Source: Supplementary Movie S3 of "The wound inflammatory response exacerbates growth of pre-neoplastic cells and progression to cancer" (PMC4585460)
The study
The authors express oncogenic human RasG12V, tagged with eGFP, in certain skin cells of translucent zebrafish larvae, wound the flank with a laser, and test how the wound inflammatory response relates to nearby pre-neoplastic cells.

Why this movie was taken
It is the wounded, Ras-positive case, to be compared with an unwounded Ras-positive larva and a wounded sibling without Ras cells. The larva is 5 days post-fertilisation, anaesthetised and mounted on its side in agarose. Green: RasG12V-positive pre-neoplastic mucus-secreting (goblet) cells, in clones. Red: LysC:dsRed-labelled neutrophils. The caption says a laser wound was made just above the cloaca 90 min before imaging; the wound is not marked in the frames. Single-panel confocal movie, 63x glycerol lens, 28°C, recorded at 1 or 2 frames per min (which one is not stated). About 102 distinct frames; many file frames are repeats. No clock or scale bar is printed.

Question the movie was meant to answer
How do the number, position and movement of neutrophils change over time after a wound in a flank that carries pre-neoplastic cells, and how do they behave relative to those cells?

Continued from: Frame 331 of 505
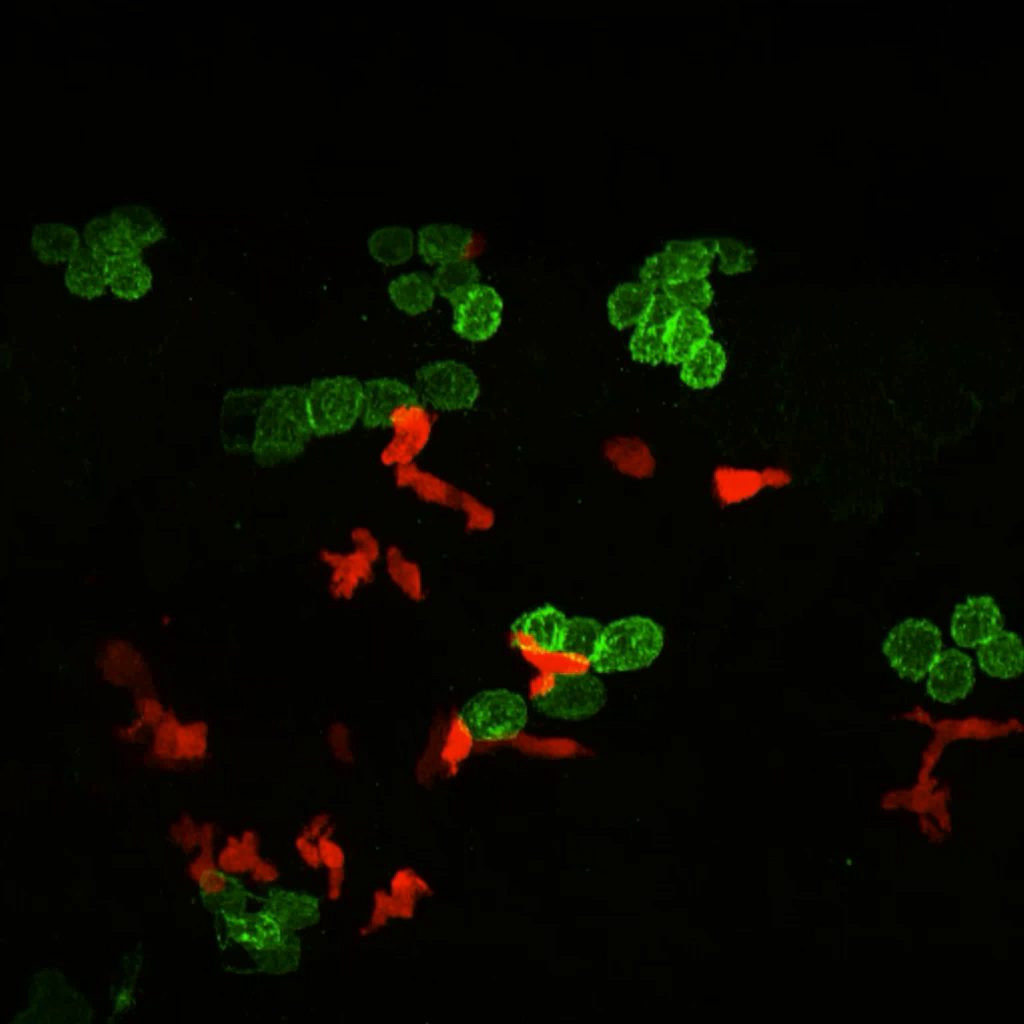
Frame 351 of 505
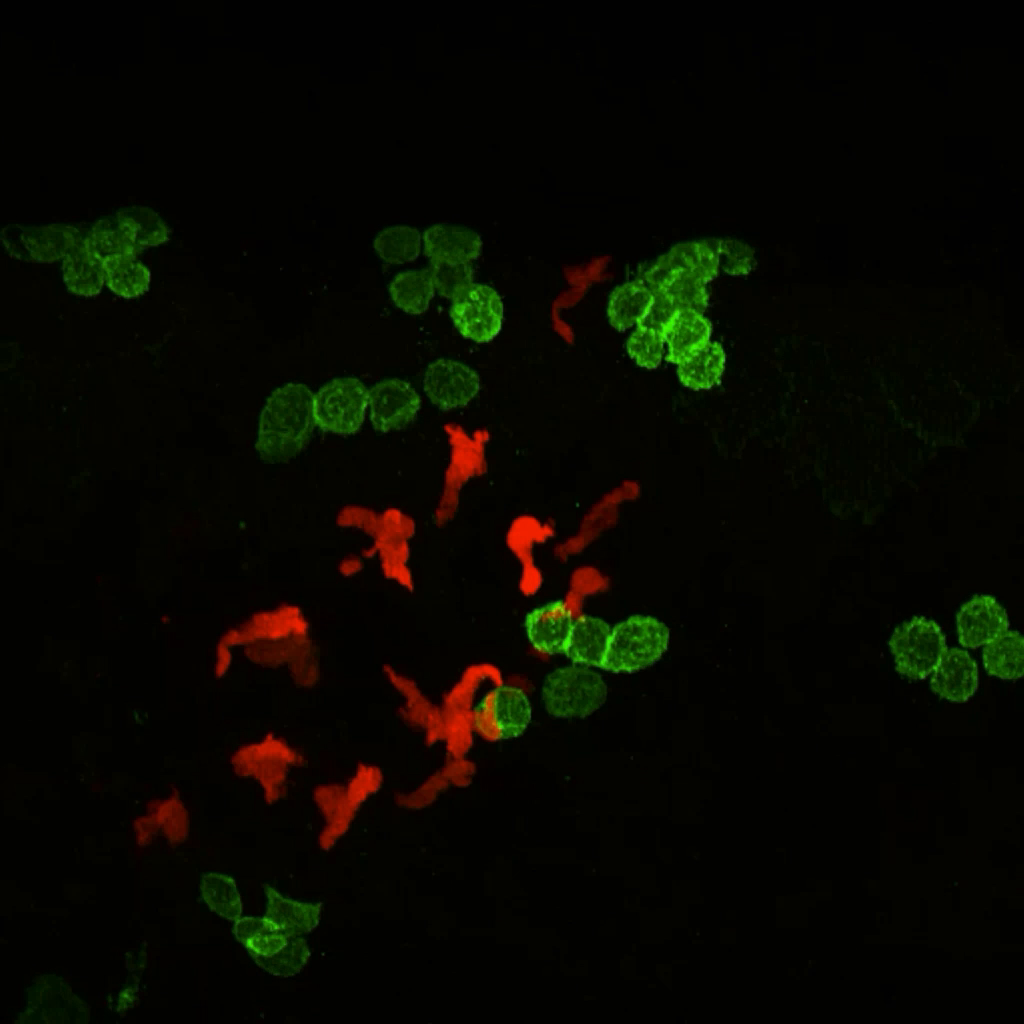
The neutrophils are regrouping around the central part of the wounded flank, reversing the outward spread in my last note, so that spread was probably wandering rather than a sign that wound retention was fading. Over roughly 2 to 4 minutes, those at the small clone pull away and leave it untouched, the one on the third cell of the chain-like clone slides along its margin and lets go, and the pair beneath the large upper clone turns back; one of them appears to reach the central clone's upper cells. Many now ring an empty patch of skin beside that clone, which may be the unmarked wound or simply unlabelled tissue. The pair near the four-cell clone leaves the field, so the count slips to about 16.

Ras clones still draw visits. The neutrophil I had leaving the middle upper clone appears instead to pass back over its cells, then heads toward the large clone. At the central clone, the wedged neutrophil withdraws, one folds around the first upper cell, and others move onto the outermost cell, one arching a process around it. Such repeat visits fit either a Ras-cell cue or nearness to the wound; intact rims argue against engulfment.

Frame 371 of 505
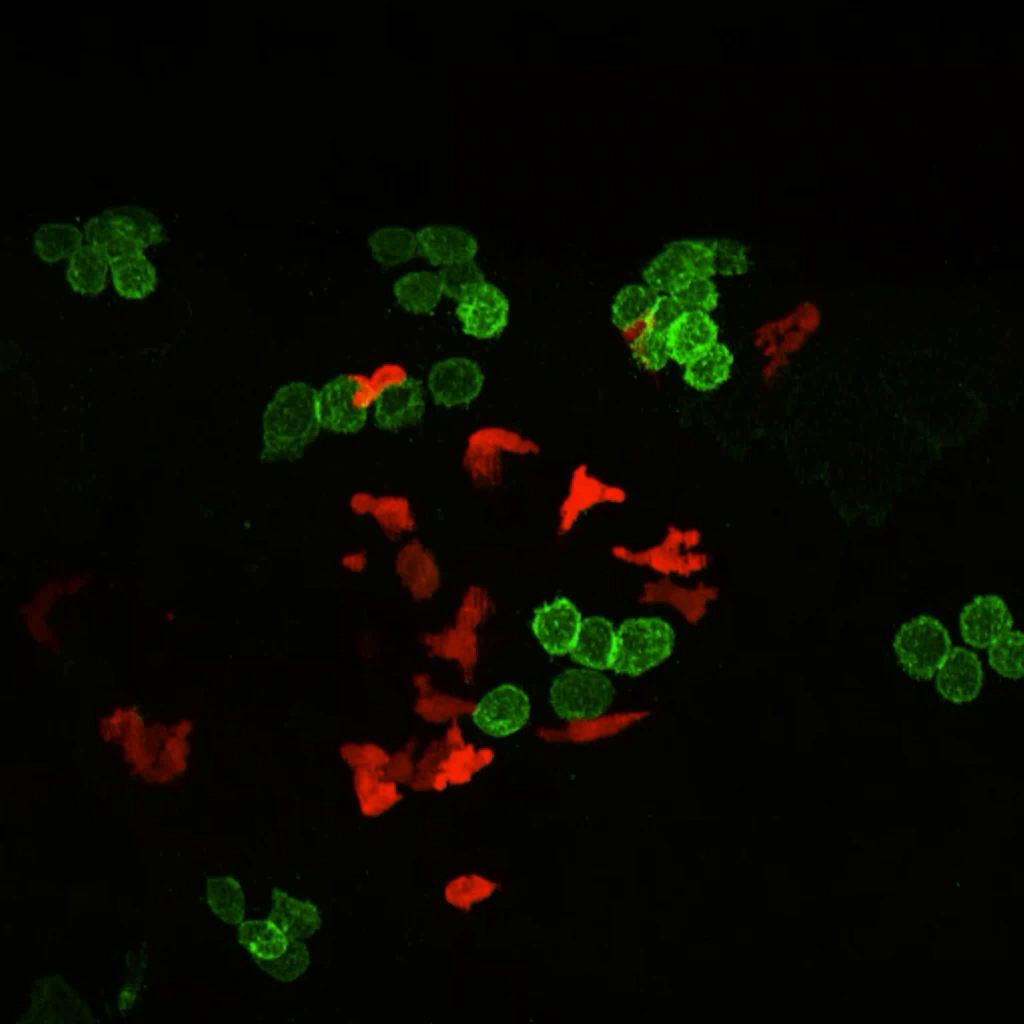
The neutrophils disperse again from the central flank while still stopping at Ras clones, so the regrouping in my last note was short-lived. Over roughly 2 to 4 minutes, several move up toward the large upper clone; by the end one overlaps its lower cells and another lies just beyond it. One climbs to the chain-like clone, crosses a cell and reaches the junction with its neighbour. Another passes the small clone without touching it, so nearness alone does not guarantee a visit.

At the central clone, neutrophils cup the lower cell, overlap the largest cell, then lie along the lower margin. The outermost cell is uncovered, covered and uncovered again with its rim intact, which fits brief surface probing better than engulfment.

A dim neutrophil crosses the empty patch, which weakens my idea that it marks the wound. The cell I had heading for the large clone left past its upper edge instead. With others entering, numbers recover to about 18, so turnover continues, probably under weak, competing wound and Ras-cell cues.

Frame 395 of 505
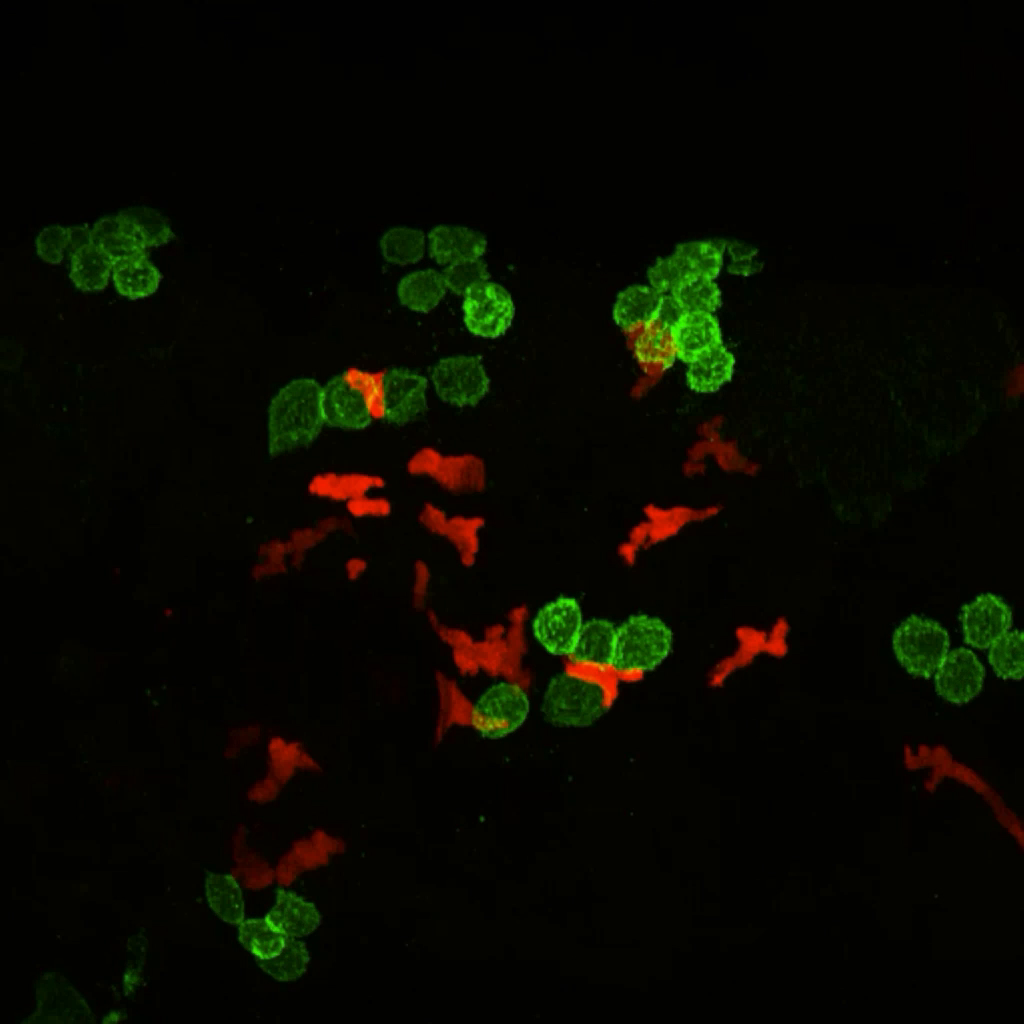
The neutrophils press back into the central clone while the lower clump beside it breaks up, so the gathering shifts between Ras clones while the total stays near 18 to 20. Over roughly 2.5 to 5 minutes, several overlie its upper row, then one wedges between the first two cells and spreads across the gap to the lower cell. Another arches over the largest cell, and contact shifts to the row's upper margin before a neutrophil fills the gap again. The cell rims reappear intact, consistent with surface probing.

At the chain-like clone, a neutrophil seems to keep contact throughout, moving around the same junction; if it is one cell, not every visit is brief, and Ras cells may sometimes retain neutrophils locally. The large upper clone is overlapped early, bared, and overlapped again at the end. One neutrophil also overlaps the small clone, then withdraws nearby.

Another crosses open skin to the far edge while one stretches in past the four-cell clone, so exchange continues. The tiny rounded LysC:dsRed body left earlier beside the central clone stays put while neutrophils pass and touch near it, as expected of a neutrophil fragment rather than a crawling cell.

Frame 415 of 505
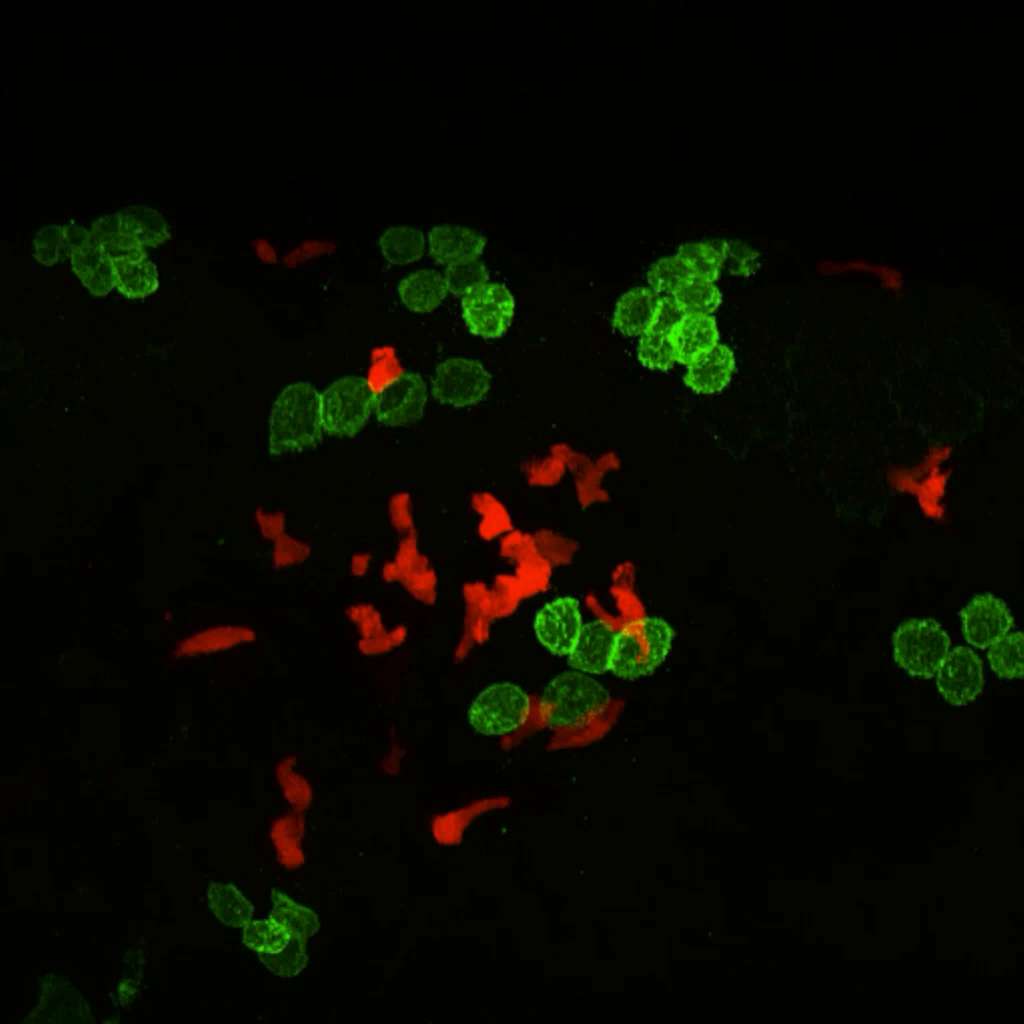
The neutrophils keep flowing through the central clone while one stays at the chain-like clone, so Ras-cell contacts differ in how long they last. Over roughly 2 to 4 minutes, a neutrophil that entered past the four-cell clone crosses toward the central clone without visiting it. It probably supplies one of the contacts there at the end, when one neutrophil sends forked processes over the largest cell and others lie beneath the lower cell. Such a direct approach suggests guidance by a wound or central-clone cue. Meanwhile the outermost cell is overlapped, then bared with its rim intact, again favouring probing over engulfment.

At the chain-like clone, a neutrophil stays around the same junction, strengthening the case for local retention, perhaps by adhesion. Another skirts the end cell and moves on. The large upper and small clones finish untouched.

Several neutrophils regroup beside the central clone's upper row as others move outward, with the total near 20. The tiny rounded LysC:dsRed body hardly moves, consistent with a fragment.

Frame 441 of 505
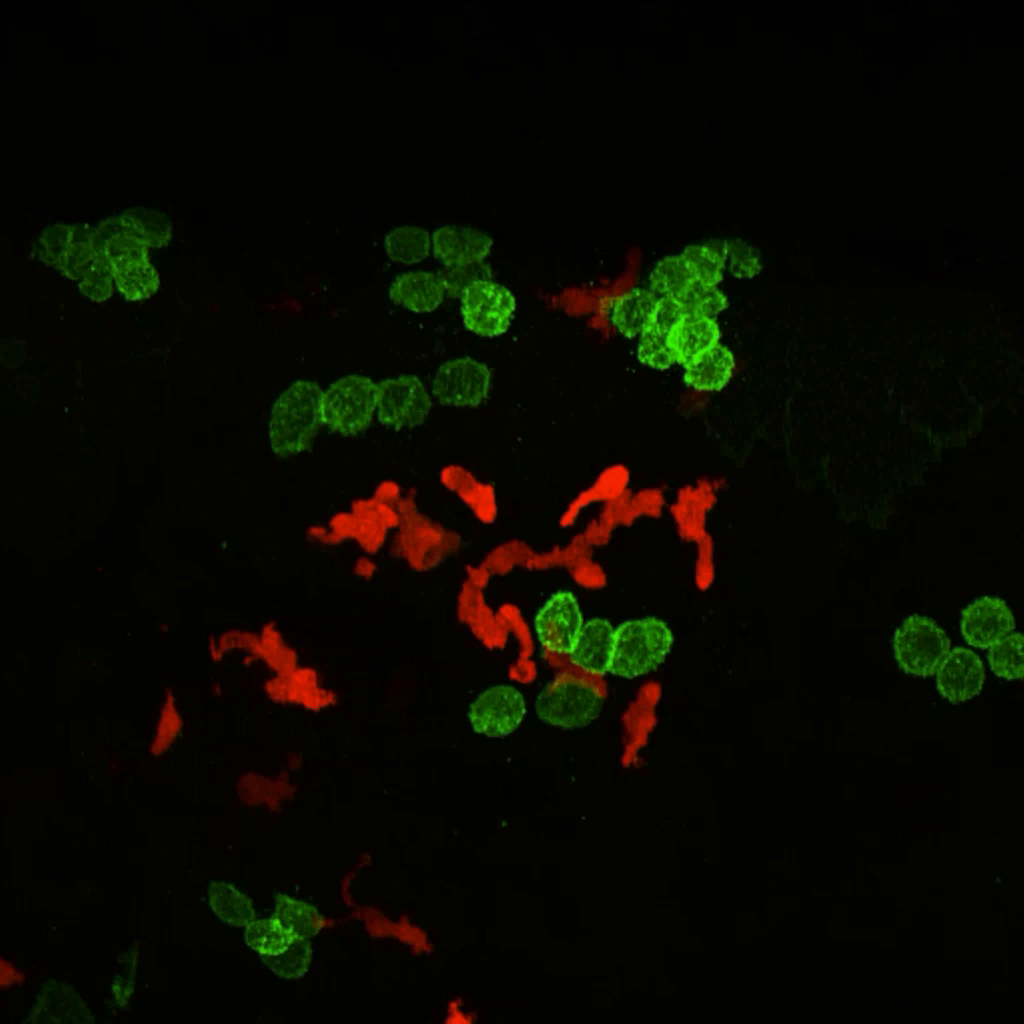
The neutrophils let go of the chain-like clone and take up three others, so even the longest Ras-cell contact so far proves temporary. Over roughly 2.5 to 5 minutes, a neutrophil at that clone's junction spreads across the neighbouring cells; then one stretches toward the central group with only a narrow end still touching, and by the end the clone is bare. If it is the same cell throughout, local adhesion probably held it until its rear detached, qualifying my retention idea rather than overturning it.

At the central clone, neutrophils touch the lower row, then slip between the rows and overlap the first upper cell. Each uncovered rim is intact, still without clear engulfment. One neutrophil presses on the large upper clone, and another extends a thin process to the small clone, which was also touched earlier.

Several neutrophils finish nearly end to end beside the central clone's upper row, perhaps following one another's signals or a shared wound cue. One leaves past the four-cell clone while others enter, keeping the total near 20.

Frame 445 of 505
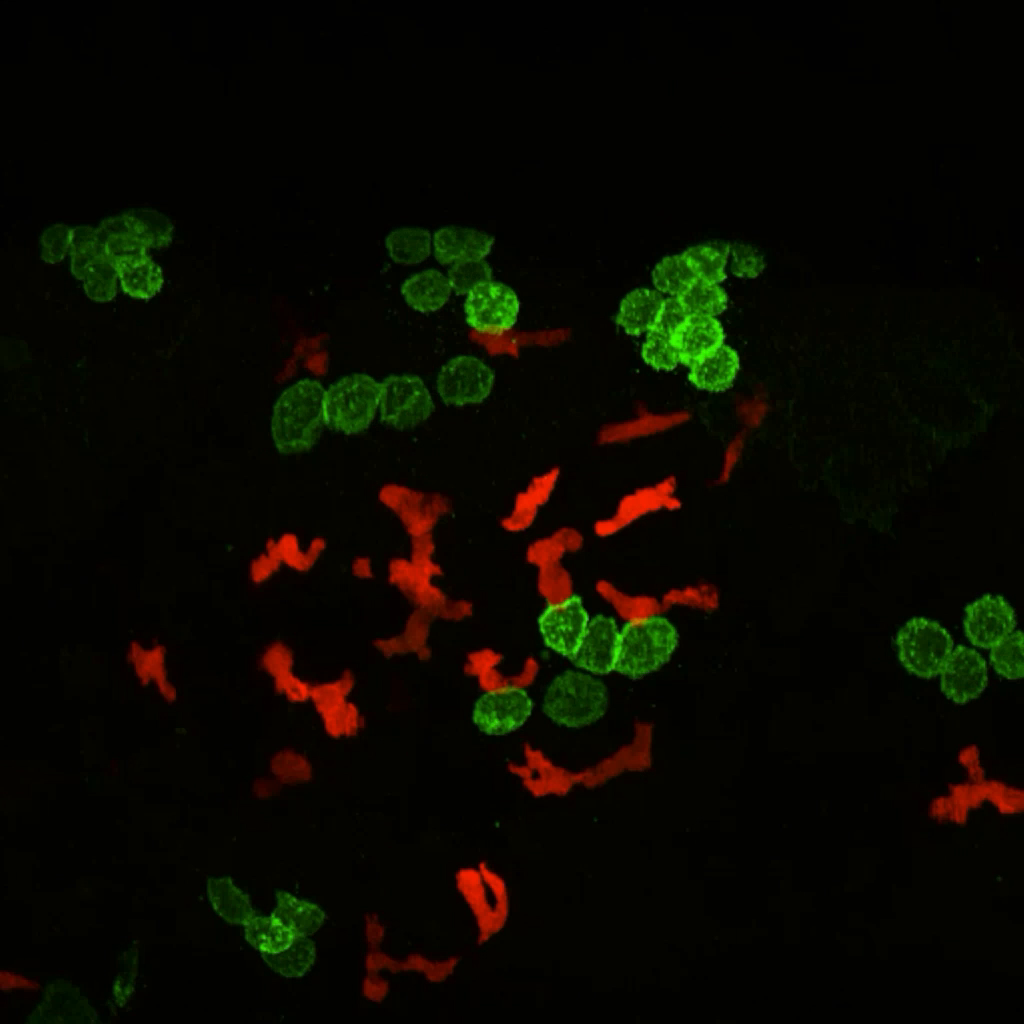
The neutrophils reshuffle across almost the whole field while the goblet cells barely move, so this is crawling rather than tissue drift. Only about 0.5 to 1 minute should separate these frames, and many neutrophils seem displaced by a cell length or more. Turnover this large is common between neighbouring time points here, so it reflects how fast these cells crawl, though it leaves their identities uncertain.

At the central clone, the neutrophil between the two rows is gone and the rims are intact, again favouring probing over engulfment. New contacts replace it: one neutrophil arches against the outermost cell, another abuts the first upper cell, and a third presses on the largest cell. The large upper and small clones are released, while a neutrophil, perhaps from the large clone, touches the middle upper clone.

The end-to-end line beside the central clone has broken up, which weakens my idea of neutrophils following one another. A branched neutrophil enters below the four-cell clone without touching it. The total is slightly above 20, consistent with continued exchange under wound or Ras-cell cues.

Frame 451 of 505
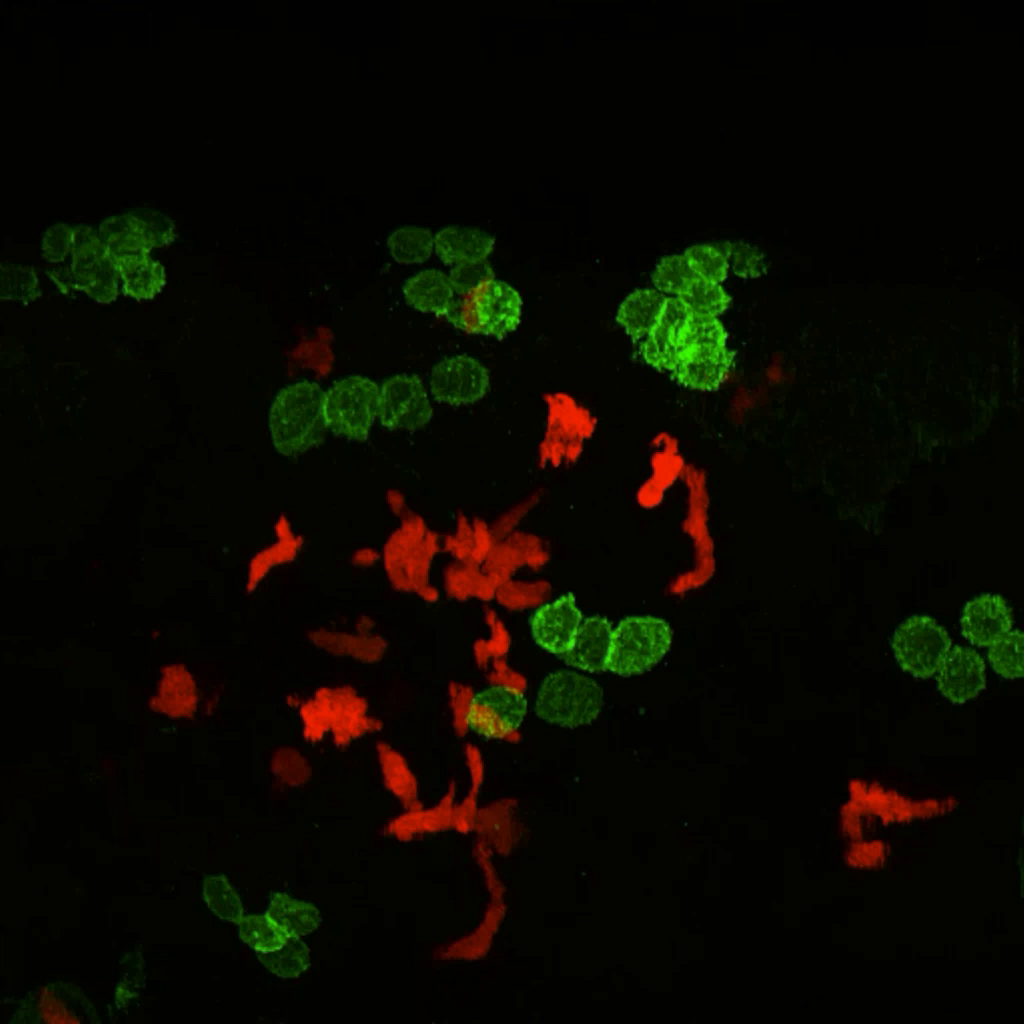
The neutrophils release the upper row of the central clone but gather just beside it, so losing contact with Ras cells need not mean leaving the area. The neutrophils that touched the first upper and largest cells are gone, and those rims are bare and intact, while several bodies pack into a broad cluster next to the row. A shared wound cue or signals between neutrophils could cause this clumping, which partly revives the idea of mutual attraction that I weakened last time.

The outermost goblet cell gains contact: a neutrophil once at its upper margin is replaced by signal along its side and across its face, while its rim persists, fitting surface wrapping or overlap rather than engulfment. At the middle upper clone, a neutrophil moves from beneath the brightest cell to the junction with its neighbours. The branched neutrophil below the four-cell clone advances inward.

The comb-like cell edges probably reflect movement during scanning, not protrusions. Numbers stay near 20.

